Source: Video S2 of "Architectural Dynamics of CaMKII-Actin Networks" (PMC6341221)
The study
The authors mix purified actin filaments with the kinase CaMKII in vitro and use electron and light microscopy to study the networks that form, and how they respond to calcium-calmodulin, crowding agents and myosin motors.

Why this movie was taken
It belongs to the single-molecule experiments on how CaMKII interacts with filamentous actin. No cells are filmed. Synthetic actin filaments, labelled and stabilised with rhodamine-phalloidin (red), are immobilised in a flow cell; GFP-tagged rat CaMKII beta holoenzymes (green spots) are in the solution. Overlap of the two colours looks yellow. Dual-colour TIRF shows only fluorescence close to the glass. Left panel, labelled "CaMKII-control": no calcium-calmodulin. Right panel, labelled "+Ca++:calmodulin": GFP-CaMKII perfused in with calmodulin in calcium buffer without ATP. The panels appear to be different fields. About 20 frames per second; the printed clock runs from 0.00 to 24.95 s. It is not stated how long after perfusion recording began. Scale bars 10 µm.

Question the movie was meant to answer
Where are the CaMKII spots relative to the actin filaments, how long do they stay, and does this differ between the two conditions?

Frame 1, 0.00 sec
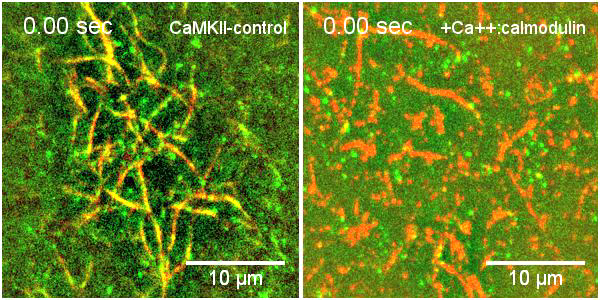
The system is a minimal version of a dendritic-spine scaffold: actin filaments held on glass, with GFP-CaMKIIβ in solution. Each holoenzyme gathers about a dozen subunits around a central hub. Other work shows that β subunits bind F-actin through elements of the regulatory segment [PMC10484527], so one holoenzyme can grip several sites and crosslink filaments. Calcium-calmodulin binds the same segment and is reported to take CaMKIIβ-actin networks apart quickly [PMC11630639]. Without added ATP, autophosphorylation should contribute little, so the comparison probes calmodulin binding itself. Phalloidin suppresses filament turnover, so spots appearing or vanishing should mainly reflect kinase binding, release or bleaching.

Without calcium-calmodulin, CaMKII already decorates the actin: GFP overlaps rhodamine along most of the filaments, patchily in the close-up, where some stretches carry more kinase than others. The filaments cross and merge into thicker strands, probably bundled by CaMKII, though one frame cannot show bundling happening. With calcium-calmodulin, most filaments and short fragments carry hardly more GFP than the background, and about four in five discrete GFP spots lie between them, either resting on the glass or passing through the thin TIRF layer; about one in five overlaps actin. This fits reduced binding, but release itself is not seen, and the fields differ in filament density and background. Residence times need later frames.

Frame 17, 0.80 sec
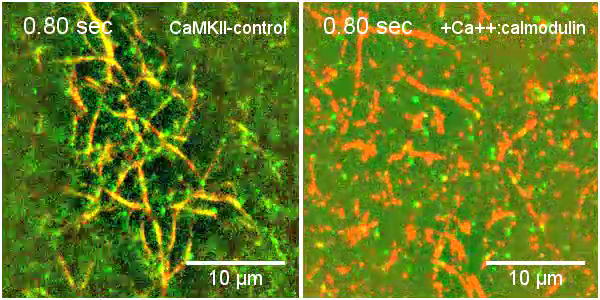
Without calcium-calmodulin, CaMKII keeps the actin decorated: GFP still traces the same strands and junctions after 0.8 s. The rhodamine image repeats the same grain and is probably one still picture, so the network's stability has to be read from the GFP coat, which shows no shift. Each holoenzyme can probably hold on through several subunits, so losing one contact need not free it. Steady decoration could still hide exchange, because single holoenzymes are not resolved on these crowded filaments. One bright GFP particle away from the network is present at 0.25 s and gone by 0.40 s, probably a CaMKII cluster passing through the thin TIRF layer without binding.

With calcium-calmodulin, the filaments stay mostly bare while many GFP spots between them vanish or are replaced, so most are brief visitors rather than kinase firmly stuck to the glass. Two signals last longer: GFP on a looped actin structure, present from about 0.1 s and still there at 0.80 s, and GFP at one end of a long filament throughout. Calmodulin therefore probably does not abolish every actin association.

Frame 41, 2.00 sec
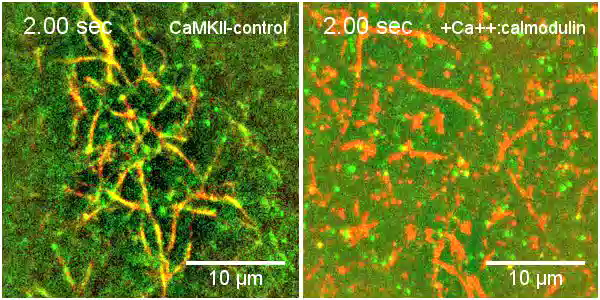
CaMKII without calcium-calmodulin still coats the same actin network after another 1.2 s. GFP stays along the main strands and junctions, while its brightness on the thinner branches flickers too much to count as binding or release. One arrival stands out: a GFP spot settles beside the upper network, off any visible filament, at about 0.95 s and is still there at 2.00 s, so kinase can be held away from visible actin. GFP at the tip of an isolated filament beside the network is not new, having been there for most of the recording so far. Multivalent attachment would explain such retention, although a holoenzyme stuck to the glass beside the tip would look the same.

With calcium-calmodulin, the GFP on the looped actin blinks off near 1.0 s, returns to the same place until about 1.7 s and has nearly gone by 2.00 s. This was a stay of roughly two seconds, or two visits close together; release is likely, though bleaching could contribute. GFP at the end of one long filament persists throughout, so some contacts outlast this interval. Most spots between filaments keep changing, consistent with calmodulin-bound CaMKII reaching the surface but rarely gripping actin.

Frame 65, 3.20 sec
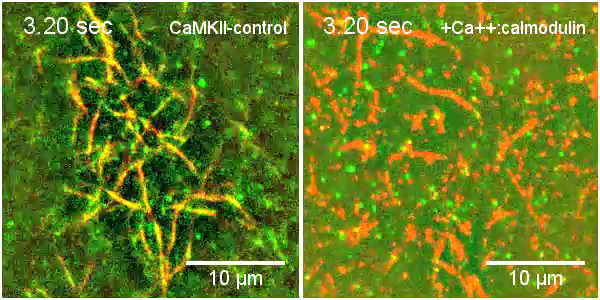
CaMKII without calcium-calmodulin goes on coating the same actin strands, whose outline in GFP has not changed at 3.20 s. Whatever exchange occurs within the decoration is too fine to resolve by eye. Free kinase still reaches the surface: bright GFP spots beside the upper network differ at 3.00 and 3.20 s, probably brief visits from solution. The off-filament GFP spot that settled beside the network at about 0.95 s stays in place for the whole 1.2 s. It is probably holding to the glass or to actin too faint to see, so persistence alone does not prove actin binding. GFP at the isolated filament tip is lost at about 2.8 s, ending a stay of nearly three seconds, so contacts in this condition can also end.

With calcium-calmodulin, the long filaments remain largely bare while most GFP spots between them turn over within fractions of a second. GFP still marks a few filament ends and small fragments, suggesting residual contacts; the one at the end of a long filament has now lasted over 3 s. Repeated visits or chance overlap could look the same for the others.

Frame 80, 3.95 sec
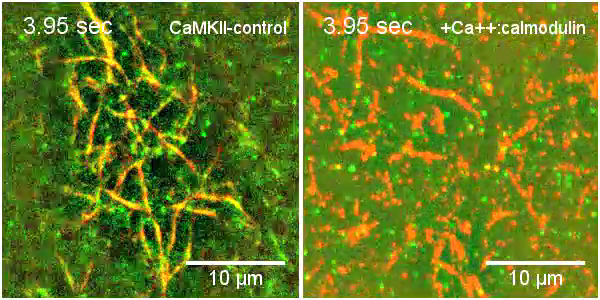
CaMKII without calcium-calmodulin keeps its hold on the actin network: GFP remains along the same strands and junctions at 3.95 s. One lower branch alternates between more and less GFP from frame to frame, but this is no larger than the flicker elsewhere and cannot be read as kinase leaving and returning. The bright GFP spot beside the upper network is gone within a few tenths of a second, as expected for a visitor from solution, whereas the steadier off-filament spot is still in place.

With calcium-calmodulin, two actin contacts on the same long, otherwise bare filament end differently. GFP at one end, followed since 0.00 s, is lost at about 3.8 s, so calmodulin-bound kinase can occasionally hold a filament end for several seconds, as one attachment or a close series. At the other end GFP is clear at 3.80 s and largely gone by 3.95 s. Calmodulin-bound holoenzymes can probably still touch actin but usually fail to secure enough contacts to stay, although chance overlap would look similar.

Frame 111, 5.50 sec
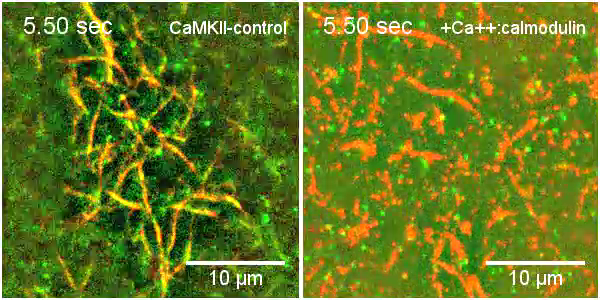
CaMKII without calcium-calmodulin keeps the actin coated for another 1.5 s: GFP follows the same strands and junctions. The coat has, however, dimmed by about 5% since the start, beneath the frame-to-frame flicker, from slow bleaching, slow net release or both. The off-filament GFP spot beside the network has now stayed in place for about 4.5 s, which fits an immobilised holoenzyme or cluster. It also shows that GFP can stay visible this long under this illumination, so bleaching alone is a less likely explanation for much briefer spots, although a bright cluster would outlast a single holoenzyme.

With calcium-calmodulin, kinase still reaches the surface but builds no lasting coat on the long filaments. Most GFP spots between them are replaced within fractions of a second, and some touch short actin fragments. More spots seem to appear at 5.00 s, but the image grain sharpens in both panels at that moment, so I would not read this as a burst of binding.

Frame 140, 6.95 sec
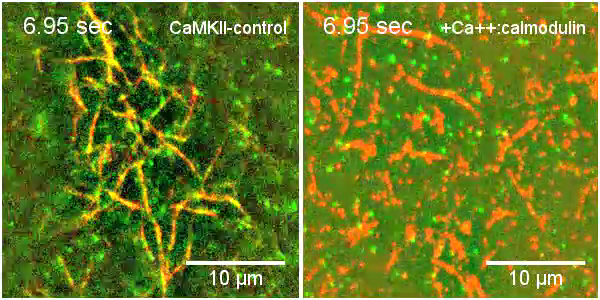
CaMKII bound to calcium-calmodulin still makes occasional contacts with actin but rarely keeps them. GFP overlaps one compact actin fragment from 5.50 to about 6.5 s and is no longer evident there by 6.70 s. A second GFP signal, on the looped actin visited earlier, is present at 5.50 s and gone by about 5.85 s. Release of weakly held holoenzymes is probable, although bleaching or chance overlap with kinase near the glass cannot be excluded. One central branched fragment behaves differently: GFP keeps marking the same peak on it, dimming and recovering, so some actin sites are held or revisited more than others. The long filaments gain no coat, and spots between them keep turning over.

Without calcium-calmodulin, CaMKII still coats the same strands and junctions, whose arrangement is unchanged. The thin side branch and the strand tip waver in GFP. The long-lived off-filament spot dims near 6.0–6.4 s, is bright again in the same place at 6.80 s and is lost by about 7.0 s. That makes a stay of roughly six seconds, ended by release or bleaching, unless a second particle took the same place after the dim phase.

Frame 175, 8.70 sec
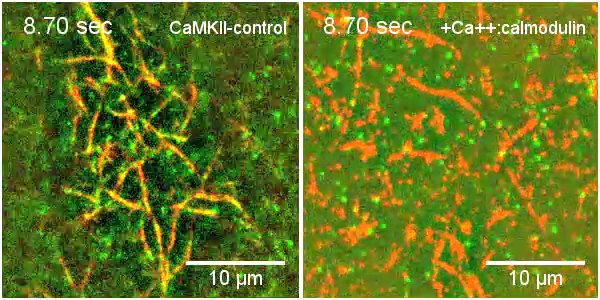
CaMKII without calcium-calmodulin still holds its actin: GFP follows the same strands and junctions at 8.70 s. The strands really are becoming poorer in GFP, though slowly: averaged over the network the coat is about 12% below its starting level. Bleaching, or a small excess of release over rebinding, would both do this. So slow a loss means that holoenzymes held by several subunits rarely let go, or that rebinding nearly balances release; the movie cannot yet separate these. A GFP spot between two lower strands, present since the start, is still there, so kinase in the gaps can be held for many seconds, by the glass or by actin too faint to see.

With calcium-calmodulin, one small actin fragment appears to carry GFP from 6.95 to about 7.55 s but has lost it by 8.70 s. This is another contact of probably about a second or less, although chance overlap remains possible. The long filaments stay largely bare while spots around them keep turning over, so kinase is reaching the surface and the scarcity on actin probably reflects weak retention rather than lack of supply.

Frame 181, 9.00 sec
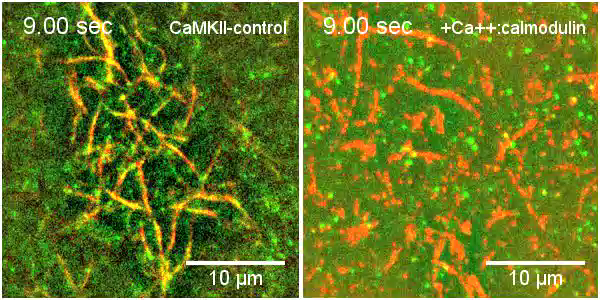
CaMKII without calcium-calmodulin keeps the same strands and junctions coated over this 0.3 s. The thin side branches still waver in GFP from frame to frame with no net change, so this interval is too short to add to the residence estimate or to show whether bound holoenzymes are exchanging.

With calcium-calmodulin, the short, branched actin fragment near the centre of the field carries two kinase signals. GFP on its peak is not new: it is already there at 8.70 s, at a site marked on and off since the start. At 9.00 s a second GFP spot joins at the fragment's base. Its release has not been seen, so whether it will be another brief visit is open, and kinase on the glass just beside the actin could look the same. The long filaments stay mostly bare. Free GFP spots look crisper at 9.00 s, but the image grain sharpens in both panels, so this is not evidence of more kinase arriving.

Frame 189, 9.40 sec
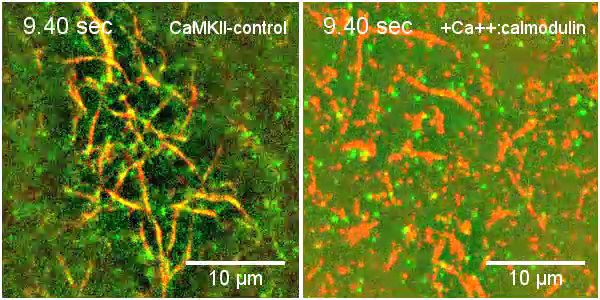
Calcium-calmodulin-bound CaMKII again lets go of actin soon after touching it. The GFP that joined the base of the short, branched fragment near the centre of the field is still there at 9.05 s and gone by about 9.3 s, a contact of roughly 0.3 s, while GFP on the fragment's peak only weakens. Release is the likely reading at the base, though bleaching or chance overlap remains possible. GFP also reaches an arm of the neighbouring thick fragment from about 9.05 s and is still there at 9.40 s. The long filaments remain largely bare.

Without calcium-calmodulin, CaMKII keeps the same strands and junctions coated, with only flicker on the thin branches. A bright GFP spot on the glass beside the lower network at 9.05 s is gone by 9.15 s, so some kinase from solution leaves quickly when it meets no actin. Not all does: the spot between two lower strands has stayed since the start.

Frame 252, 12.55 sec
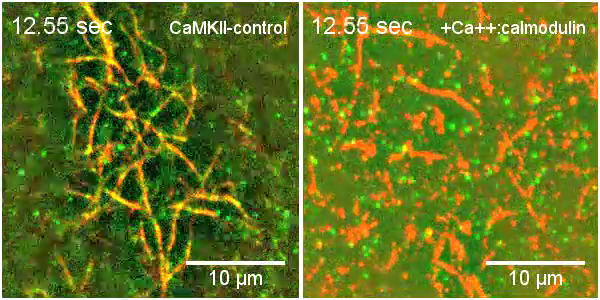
Without calcium-calmodulin, CaMKII has now kept the same strands and junctions coated for over 12 s, although the coat has lost about 15% of its starting GFP. Holoenzymes may hold on and bleach slowly, or be released slightly faster than they are replaced. Off the strands, kinase is not always a brief visitor: a bright GFP spot settles left of the network at about 11.75 s and is still there at 12.55 s, and another in a gap between strands, followed since about 9.4 s, brightens at 12 s and stays. Glass or actin too faint to see could hold them.

With calcium-calmodulin, the contact left open at 9.40 s proves brief: the arm of the thick actin fragment has lost its GFP by about 10.2 s, after roughly a second. Two new contacts last longer. GFP brightens on the peak of the neighbouring branched fragment from about 11.2 s, and returns to the looped actin at about 11.65 s; both are still there at 12.55 s. Many GFP spots still lie between largely bare filaments, so kinase supply has not run out. Weak retention is the rule, but some actin sites keep kinase for a second or more.

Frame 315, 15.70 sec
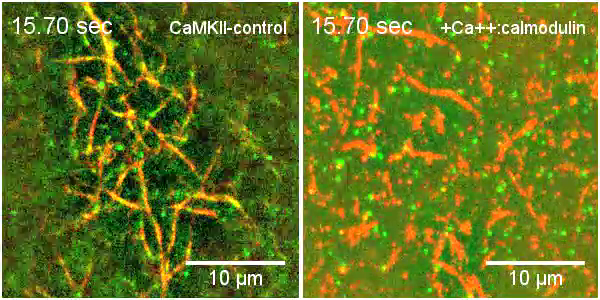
CaMKII without calcium-calmodulin has now kept the same strands and junctions coated for nearly 16 s, with no visible drift of the coat, but with almost a fifth of its GFP lost since the start. One thin side branch looks richer in GFP at 14.10 s but has returned to its usual balance by 14.65 s, so I read no binding there. A GFP spot in a gap between strands stays in place from 14.10 to 15.70 s, probably held by the glass or by faint actin. The bright spot left of the network lasts until about 14 s, a stay of over two seconds, and one below it from about 13.3 to 15.6 s, so kinase off the strands can linger here too.

With calcium-calmodulin, GFP appears on one of the compact central actin fragments at about 13.0 s and has faded by 13.60 s, probably another short-lived contact, though chance overlap is possible. The looped actin loses its GFP at about 14.0 s, after more than two seconds. On the peak of the branched fragment GFP dims and recovers but is present through most of the interval, so one long attachment and repeated visits look alike. Long filaments remain largely bare.

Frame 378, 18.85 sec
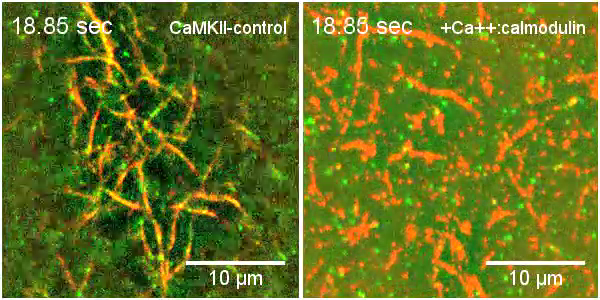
CaMKII without calcium-calmodulin still coats the same strands and junctions after nearly 19 s, at about three quarters of its starting GFP. The clearest changes are off the main strands. A bright GFP spot in an upper gap, steady for several seconds, disappears at about 17.0 s. The spot in the gap followed since 14.10 s is still there at 18.30 s but missing by 18.85 s. Stays of over 4 s that end abruptly suggest release of immobilised holoenzymes or clusters, or bleaching. GFP also brightens at one side-branch tip at about 17.5 s and is no longer evident by 18.85 s. Kinase may therefore visit actin briefly here too, or land on the adjacent glass, so a steady coat need not mean that every contact is long.

With calcium-calmodulin, long filaments remain largely bare while surrounding spots turn over. GFP overlaps a compact central fragment at 18.85 s, a possible new contact whose duration is unknown. On the peak of the branched fragment GFP fades at about 16.6 s and is back by 17.35 s, which looks more like repeated visits to a favoured site than one attachment.

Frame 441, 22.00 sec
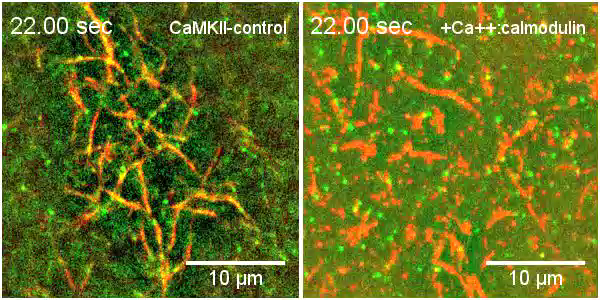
Without calcium-calmodulin, CaMKII has now kept the same strands and junctions coated for 22 s, but only about three quarters of its starting GFP remains, so the coat is being lost slowly or bleaching without full replacement. Kinase beside the actin behaves in two ways: a bright GFP spot below the lower left branch at 19.40 s is gone by 19.90 s, probably a brief visitor to the glass, whereas another beside that branch arrives at about 21.3 s and is still there at 22.00 s. The image grain sharpens at 22.00 s, so I would not call the extra GFP on a short inner strand new binding.

With calcium-calmodulin, the possible contact on the compact central fragment is resolved as very brief: GFP is gone within a few tenths of a second of 18.85 s and absent at 19.40 s. By contrast, GFP settles on an arm of the neighbouring compact fragment at about 20.8 s and is still there at 22.00 s. GFP on the branched fragment's peak, marked on and off until now, is largely lost after about 21 s. At 22.00 s GFP also touches one end of a long filament. Most filament length remains bare while spots turn over nearby, still favouring weak retention over lack of supply.

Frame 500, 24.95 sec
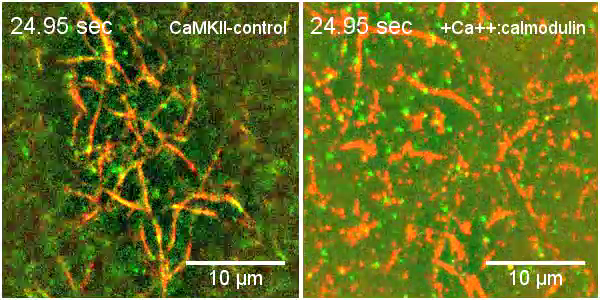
CaMKII without calcium-calmodulin ends the recording still coating the same strands and junctions after almost 25 s, with the network's outline unchanged and about a quarter of the coat's GFP lost. The spot beside the lower left branch leaves at about 22.4 s, after roughly a second. Another bright spot, left of the network, is seen only at about 23.0–23.25 s. Both are probably kinase touching the glass, while the coat on actin persists, through long-held multivalent contacts, rebinding, or both; its slow dimming could be bleaching or slow net release.

With calcium-calmodulin, the GFP at the end of the long filament, clear from about 22.1 s, is largely gone by 23.0 s, so another contact has probably ended. One contact does last: GFP on the arm of a compact central fragment is still there at 24.95 s, over 4 s after it arrived, though dimmer from about 23.6 s. The long filaments never gain a coat. Overall, the movie supports calmodulin weakening CaMKII's retention on actin without abolishing it. It does not show a coated filament being stripped, and the different fields and crowded control coat prevent a direct comparison of single-holoenzyme residence times on actin.

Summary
CaMKIIβ is a multi-subunit kinase whose holoenzyme can grip actin at several sites, so losing one contact need not free it: each contact is weak (micromolar), and several together stabilise it [PMC4968397]. Calcium-calmodulin is known to dismantle CaMKIIβ-actin networks quickly [PMC11630639]. Without it, GFP-CaMKII already coats a connected actin network at 0.00 s and still marks the same strands and junctions at 24.95 s. The coat dims steadily, losing about a quarter of its GFP contrast in 25 s. Bleaching or slow net release could cause this. Off the strands, many bright spots leave within half a second, but others stay for several seconds, for example 0.95 to about 7.0 s and about 9.4 to 17.0 s.

With calcium-calmodulin, long filaments carry almost no GFP above background throughout. Spots typically last 0.15 s, and about nine in ten under 0.5 s. Most actin contacts are brief, for example about 0.3 s at 9.00 s, but a few last seconds: 0.00–3.8 s at a filament end, 11.65–14.0 s on a loop and 20.8 s to the end on a compact fragment. The rhodamine layer appears to be one still image, so it cannot show whether actin moves or stays; only the control's GFP coat shows that its network did not shift.

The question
Partly answered. Location differs clearly: CaMKII lies along actin without calcium-calmodulin, but mostly between filaments with it. Even so, 17–21% of spots in the calmodulin field overlap actin, against about 12% expected by chance, so some affinity probably remains. Residence also differs. One second after a given frame, about 3–9% of spots on actin and 5% of those off it are still marked with calcium-calmodulin; in the control, about 60% of bright points on the coat are, and a third of spots off the strands. Individual holoenzymes are not resolved within the coat, so long binding and rapid rebinding look alike. Bleaching is too slow to explain losses within a fraction of a second unless replacement hides it in the coat. The movie supports weaker retention, but does not show calmodulin stripping a coated filament, and the fields differ.

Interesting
First, the control actin forms a connected network, whereas the calmodulin field holds mostly separate filaments and fragments. CaMKII crosslinking may have gathered filaments before recording. Confidence is low, because deposition or field choice could explain it. Filming one field, with the actin refreshed in every frame, while adding CaMKII, then calcium-calmodulin, would test this.

Second, control spots lying off visible strands also stay longer than those in the calmodulin field. Calmodulin may weaken sticking to the glass as well, or the control gaps may hold actin too faint to see. Confidence is low to moderate, since display scaling and fields differ. Tracking single GFP-CaMKII on actin-free glass in both conditions would test it.

Third, with calcium-calmodulin, a few actin sites hold or regain kinase repeatedly, above all the peak of one central branched fragment, marked on and off for about 21 s. Clustered or exposed sites might favour capture. Confidence is low to moderate: overlap exceeds chance modestly, on large and small actin objects alike. Labelling filament ends, and repeating the shifted-mask comparison in more fields, would test it.

